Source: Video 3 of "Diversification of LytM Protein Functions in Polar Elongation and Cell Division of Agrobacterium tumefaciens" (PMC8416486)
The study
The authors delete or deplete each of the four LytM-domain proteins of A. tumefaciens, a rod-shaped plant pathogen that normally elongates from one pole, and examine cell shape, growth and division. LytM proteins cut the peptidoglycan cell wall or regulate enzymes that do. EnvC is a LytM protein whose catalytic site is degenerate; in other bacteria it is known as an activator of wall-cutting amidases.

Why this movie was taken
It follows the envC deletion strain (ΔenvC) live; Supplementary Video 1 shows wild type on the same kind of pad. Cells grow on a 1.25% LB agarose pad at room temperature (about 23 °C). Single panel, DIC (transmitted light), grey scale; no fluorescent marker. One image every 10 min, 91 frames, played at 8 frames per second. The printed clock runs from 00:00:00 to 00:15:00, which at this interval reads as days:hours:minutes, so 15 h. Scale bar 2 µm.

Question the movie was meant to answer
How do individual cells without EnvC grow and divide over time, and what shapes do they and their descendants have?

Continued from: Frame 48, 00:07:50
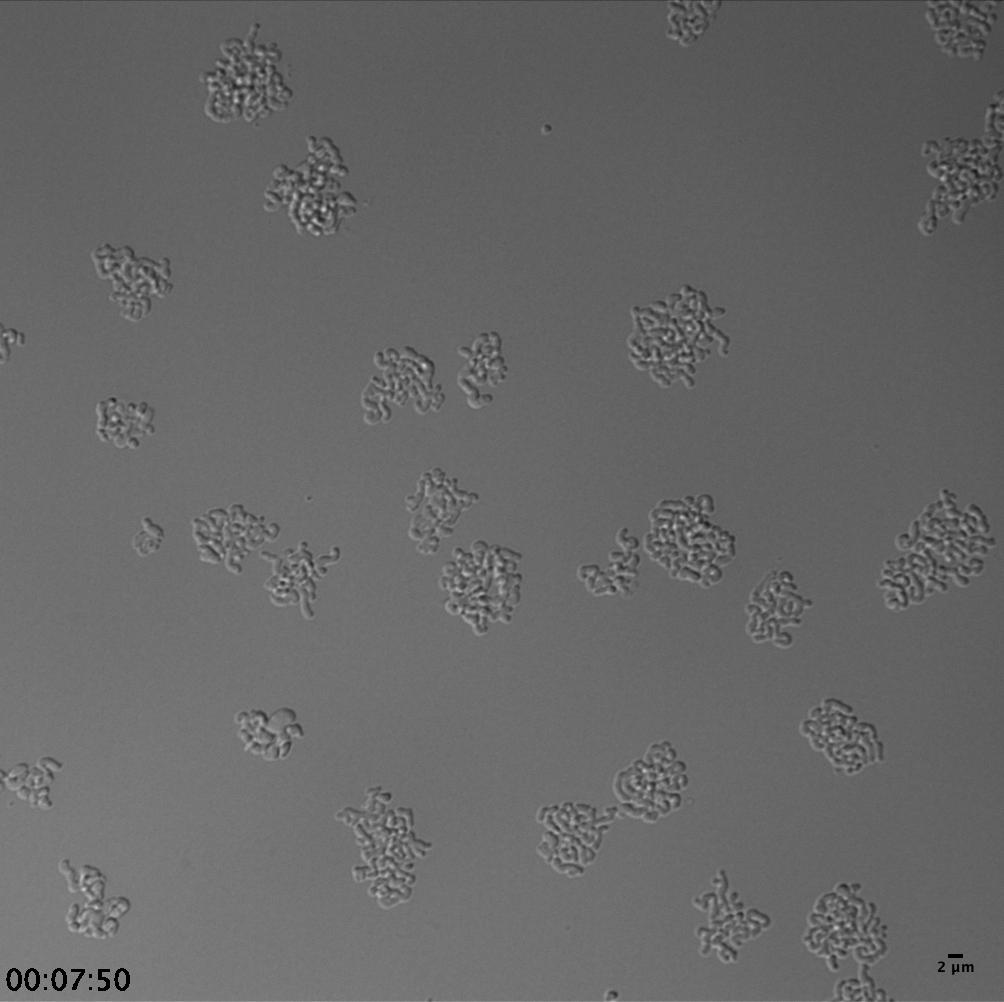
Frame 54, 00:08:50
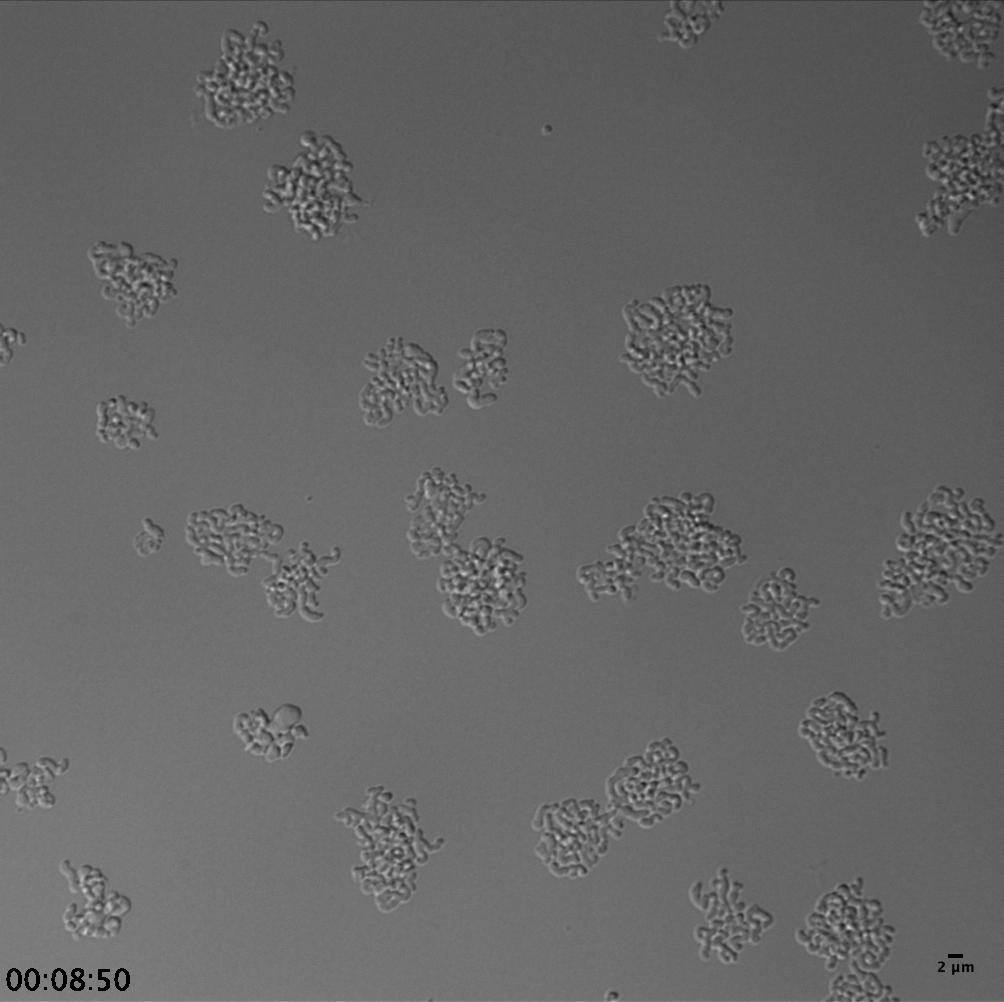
The ΔenvC groups keep growing outward, and several now run into their neighbours. The V-shaped group right of centre meets the large compact group within the first 10–20 min, and the V's hollow fills as its arm presses against that mass. The two central groups also come into contact, so outlines here no longer separate families. Free cells still do not appear between groups, which is compatible with slow separation but, since wild-type families also stay compact on agarose, is weak evidence for it.

The spiky left-hand group's lower arm curves into a smooth hook out on the open pad. It bends along its length rather than at one notch, and nothing blocks its tip, so wall growth that is stronger on one side is a better explanation than yielding at a weak link. The coiled group at right pushes a knobbed arm out from its edge.

The large swollen lobe becomes rounder and bulges farther out without visibly constricting or bursting. Its wall probably still holds turgor but no longer imposes a rod shape. The bright spot on the arched group's crest persists, and contrast inside most masses keeps rising, which supports cells stacking out of plane.

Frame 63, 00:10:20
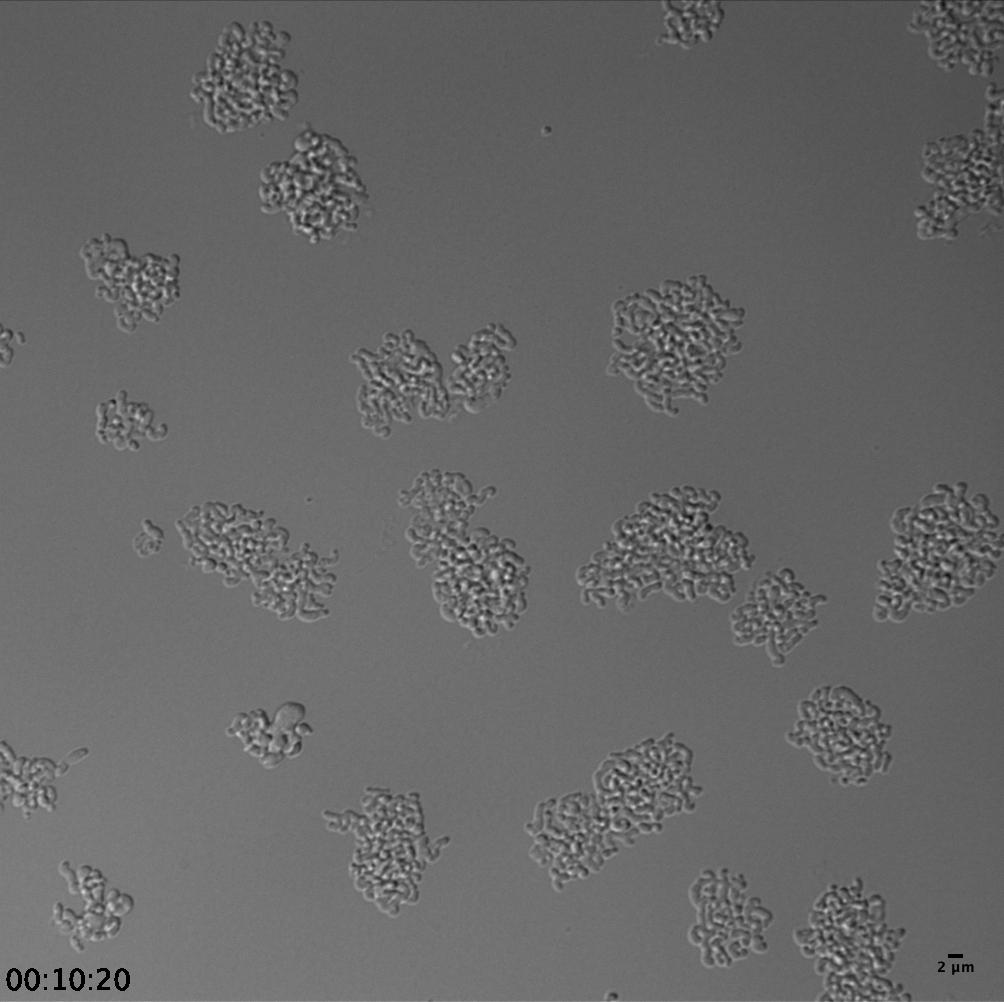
The ΔenvC groups keep gaining mass, but more slowly: their footprint now needs more than 4 h to double. Growth fills hollows: the former V-shaped group spreads along its neighbour to form a broad arch, and the left-hand pair of groups merges. The coiled right-hand group rounds up around its former arm, as expected if arc-shaped cells repack rather than disperse.

The first loose residue appears. At 10:00 a faint, grainy patch shows up beside the upper of the two central families, and small specks lie just below the lower one. Burst cells are a likely source, since faulty wall assembly could let turgor rupture them. But both patches appear in the same frame, so debris carried in by surface liquid is also possible. The smooth cells at the lower edge of the far-right group gain lobes rather than vanish, and the large swollen lobe survives, so swelling does not mean immediate bursting.

At the left edge an arm sends out a pale, nearly straight rod beyond a narrow junction, its tip advancing about 2.5 µm in an hour. Some descendants can therefore still take rod shape, and this one may be close to separating. Below the lower-left group, a short body has emerged and lies across a narrow gap from about 9:50, another possible separation.

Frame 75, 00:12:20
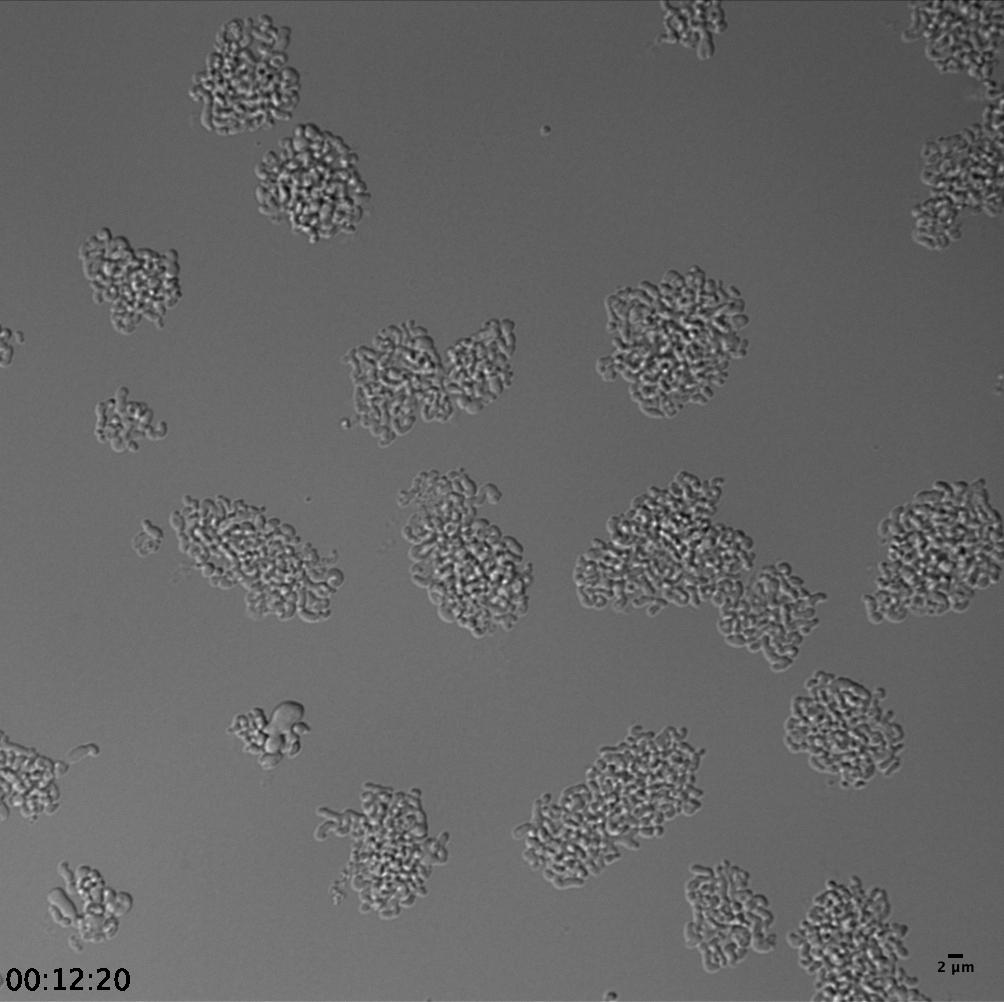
The ΔenvC groups still gain cells, but their outlines expand much more slowly than in the first hours: the total footprint would now need about 8 h to double, and the large compact group right of centre widens by only about a tenth. Crowding, limited nutrients or oxygen, or growth out of plane could explain this; DIC outlines do not measure thickness. Much new growth fills hollows: the two lower-central groups become one oblong mass, and the broad arch meets its lower-right neighbour by about 11:00.

Envelope failures become plainer. An edge cell of the arched group turns pale at 11:00, and by 11:10 a small round body sits beyond it on a thin stalk, then becomes sharply refractile. A membrane bleb pushed out where the wall gave way is the likeliest reading. Beside the lower-central group, ragged beads appear abruptly between 11:40 and 11:50, probably the remains of a burst cell.

Loss of rod shape continues. In the lower-left group, part of a notched arm widens into a smooth oval within about 50 min, and the older swollen lobe barely enlarges. These cells probably keep adding wall without confining it to a narrow pole or septum.

The rod at the left edge curls at its tip from about 11:30 while its shaft pales. It stays beside its group, so complete separation remains unproven.

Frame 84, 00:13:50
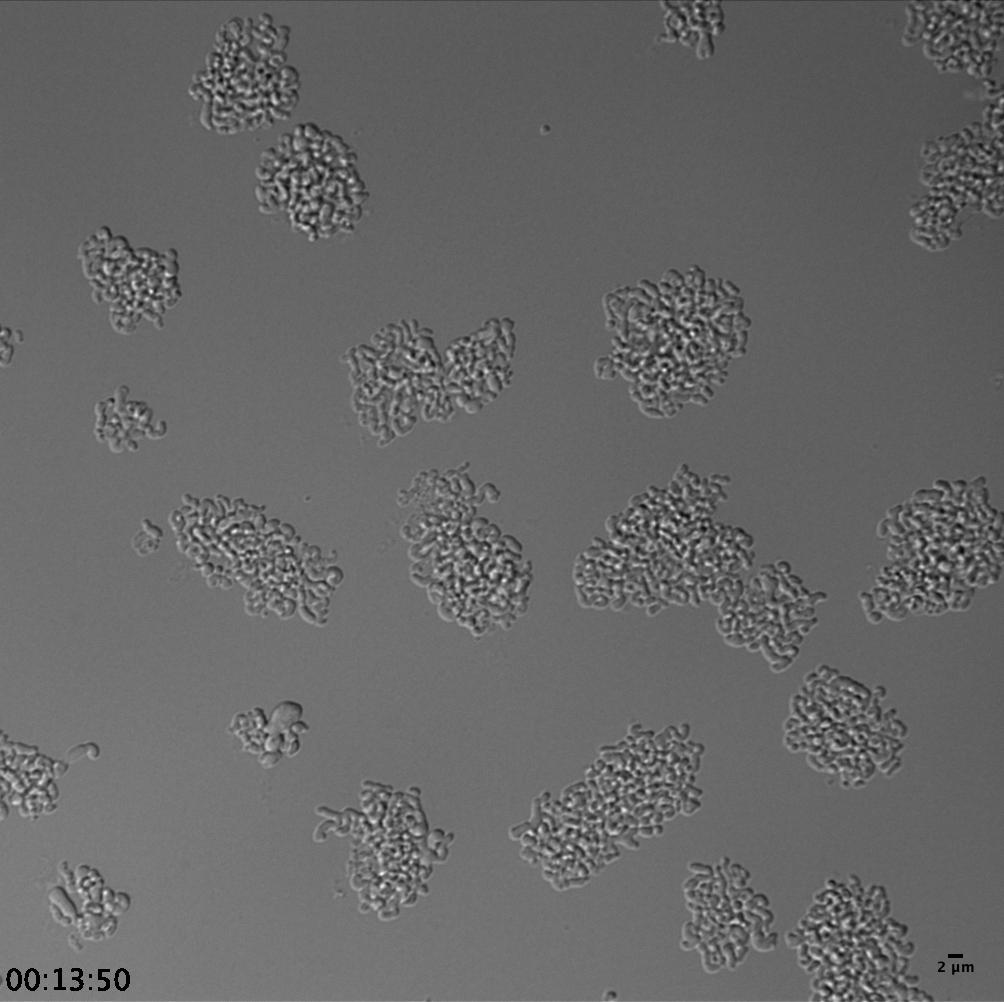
Growth of the ΔenvC groups has nearly stalled: over 90 minutes their total footprint rises by only about 2%, and most outlines advance by less than a lobe. The little growth that remains is at free tips, such as the left end of the oblong mass and the uppermost arm of the broad arch. The many lineages slowing together suggest a shared limit, such as nutrients, oxygen or crowding, added to the division defect, though growth out of plane could be missed.

Loose material is lost in one step. The beads beside the lower-central group and the refractile bleb beside the arched group both persist until 13:10 and are nearly gone at 13:20, when cells next to the bleb also shift. Two distant structures going in the same 10 minutes suggests that a movement of liquid on the pad carried them off, though the bleb may also have burst. Either way, remnants and blebs were only loosely held, unlike the cells, which stay in their groups.

The old swollen lobe stops enlarging but remains intact, so its envelope still holds. The rod at the left edge hooks a little further at its tip above a pale shaft, yet does not move away, leaving its separation unresolved.

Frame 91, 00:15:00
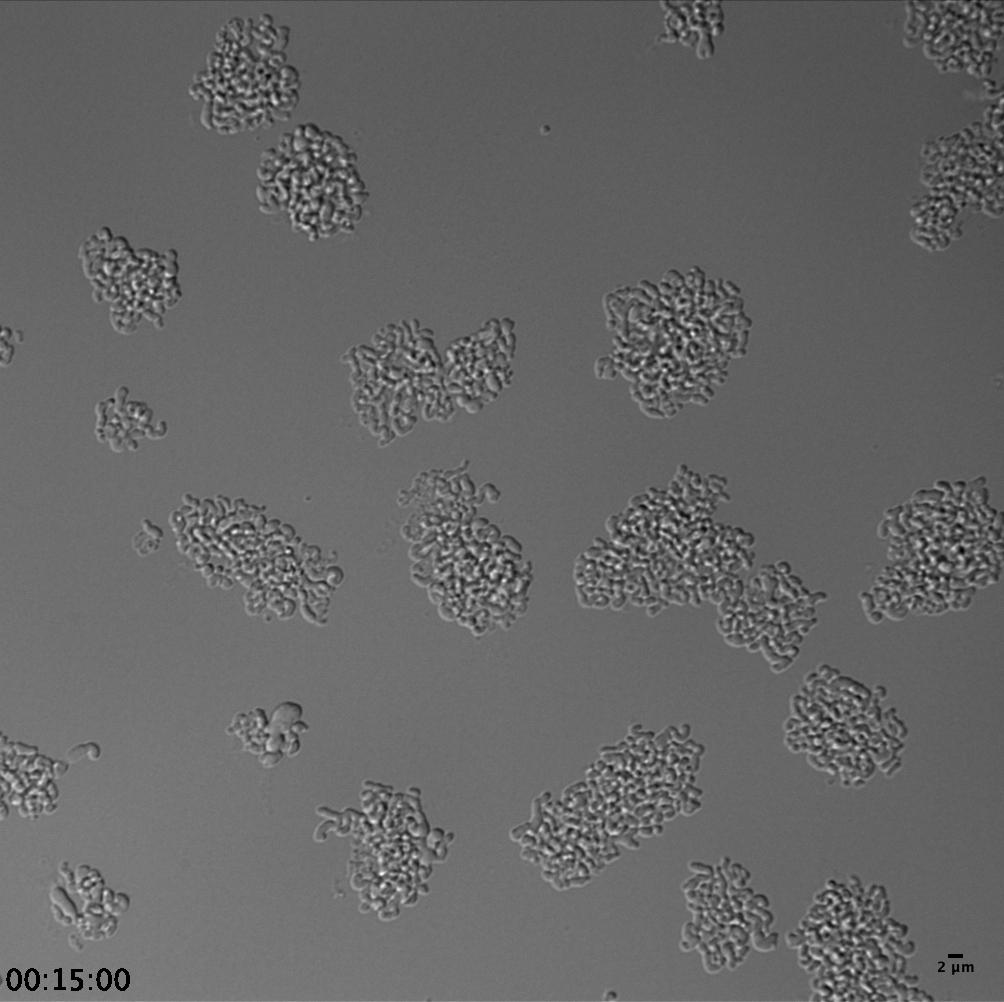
The ΔenvC groups have essentially stopped expanding: over these 70 minutes their total footprint does not grow, and outlines and most individual lobes stay in place, including the free tips that were still advancing before. Because separate groups stop together, and small ones stop as well as large, a shared limit such as nutrients, oxygen or pad condition is more likely than local crowding alone. DIC cannot tell whether these cells are dormant, dying or still thickening out of plane.

The groups do not loosen during the pause, but this is weak evidence for intact links, since without growth little would push even fully separated siblings apart. The hooked rod at the left edge stays put, its separation unresolved. The large swollen lobe remains intact, and I see no clear new lysis.

Over 15 h, then, cells without EnvC grew and constricted repeatedly, but as curved, lobed cells that formed knotted families instead of the parallel rows of straight rods made by wild type, with some swollen cells. This fits poor amidase activation, with slow septal splitting and misplaced wall growth, which outlines alone cannot prove.

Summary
*Agrobacterium* inserts new wall, constricts, then splits the septal wall so siblings part. In other bacteria EnvC activates the amidases that do the splitting. Here ΔenvC cells began (0:00) mostly as pairs, chains or small groups of short, plump, curved lobes. By 2:00 most groups had added length and lobes, so wall growth and constriction do not need EnvC; early footprint doubling, about 2.4 h, was close to wild type's. Growing cells curved: a lone rod became a hook by 2:00 and a ring by 4:00, and free arms hooked on open pad through 8:50, so the bend lies in the wall, not only in crowding. Descendants mostly stayed together, though one parted from a left-hand group from about 2:30 and grew alone. Some cells lost rod shape: swollen lobes were obvious by 5:30, and the largest persisted to 15:00. Neighbouring families merged increasingly from about 7:50. Faint residue from 10:00, a bleb at 11:10 and beads at 11:50 suggested occasional envelope failure. Expansion slowed steadily after about 5 h and had essentially stopped by 13:00 in large and small groups alike, suggesting a shared limit such as nutrients, oxygen or pad condition.

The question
The movie answers this largely for shape and partly for division. Without EnvC, most cells grow and constrict repeatedly, but as bent, lobed cells that form chains, branched-looking clusters and knotted masses, with a minority of large swollen cells. Frames 0:00 and 2:00 show lobes accumulating and cells curling; 7:20 shows the compact families; 10:20 and 15:00 show swelling, merging and the plateau. Staying together is not itself the defect: wild-type families (Video 1) are also compact at 7 h, and their new siblings also pivot side by side. The differences are that wild type starts mostly as single rods and packs as nearly straight, parallel rods. Cells without the amidase AmiC (Video 5) form similar curved, lobed clusters, which fits EnvC acting through amidase activity. DIC cannot distinguish an unsplit septum, an open constriction, a true branch or adhering siblings, and crowding hides individual lineages later.

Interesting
1. Large swelling is concentrated in a few slow-growing families, notably at lower left. Three such families expanded about 3.5–5-fold over the movie, against 8–30-fold in small-lobed ones. Failed division may redirect wall synthesis, or sick cells may swell. The association is moderately certain, its cause unknown. Fluorescent D-amino acid pulses with FtsZ imaging would show where wall is added.

2. Cells curl with no obstacle (lone rod 0:00–4:00; left-hand arm 7:50–8:50). New poles normally form at the division site [PMC8546619], so a septum split late or unevenly may leave a growth zone pointing off axis. Curvature is certain, this cause a guess. D-amino acid pulses at curling tips, with and without an active amidase, would test it.

3. The upper family of the merged central pair stays low in contrast and becomes grainy inside, with residue nearby, while its partner remains thick (10:00 to 15:00). This could mean widespread loss of viability within one family, though height or focus may contribute; confidence is low. Propidium iodide with a membrane dye would test it.

4. Some junctions fold within 10 min with little added mass (0:10, 7:20–7:30). They may be mechanical hinges, or merely the normal slide of parted siblings, as in wild type. Photobleaching cytoplasmic GFP would show whether cytoplasm is shared; electron tomography would show whether wall still joins siblings.

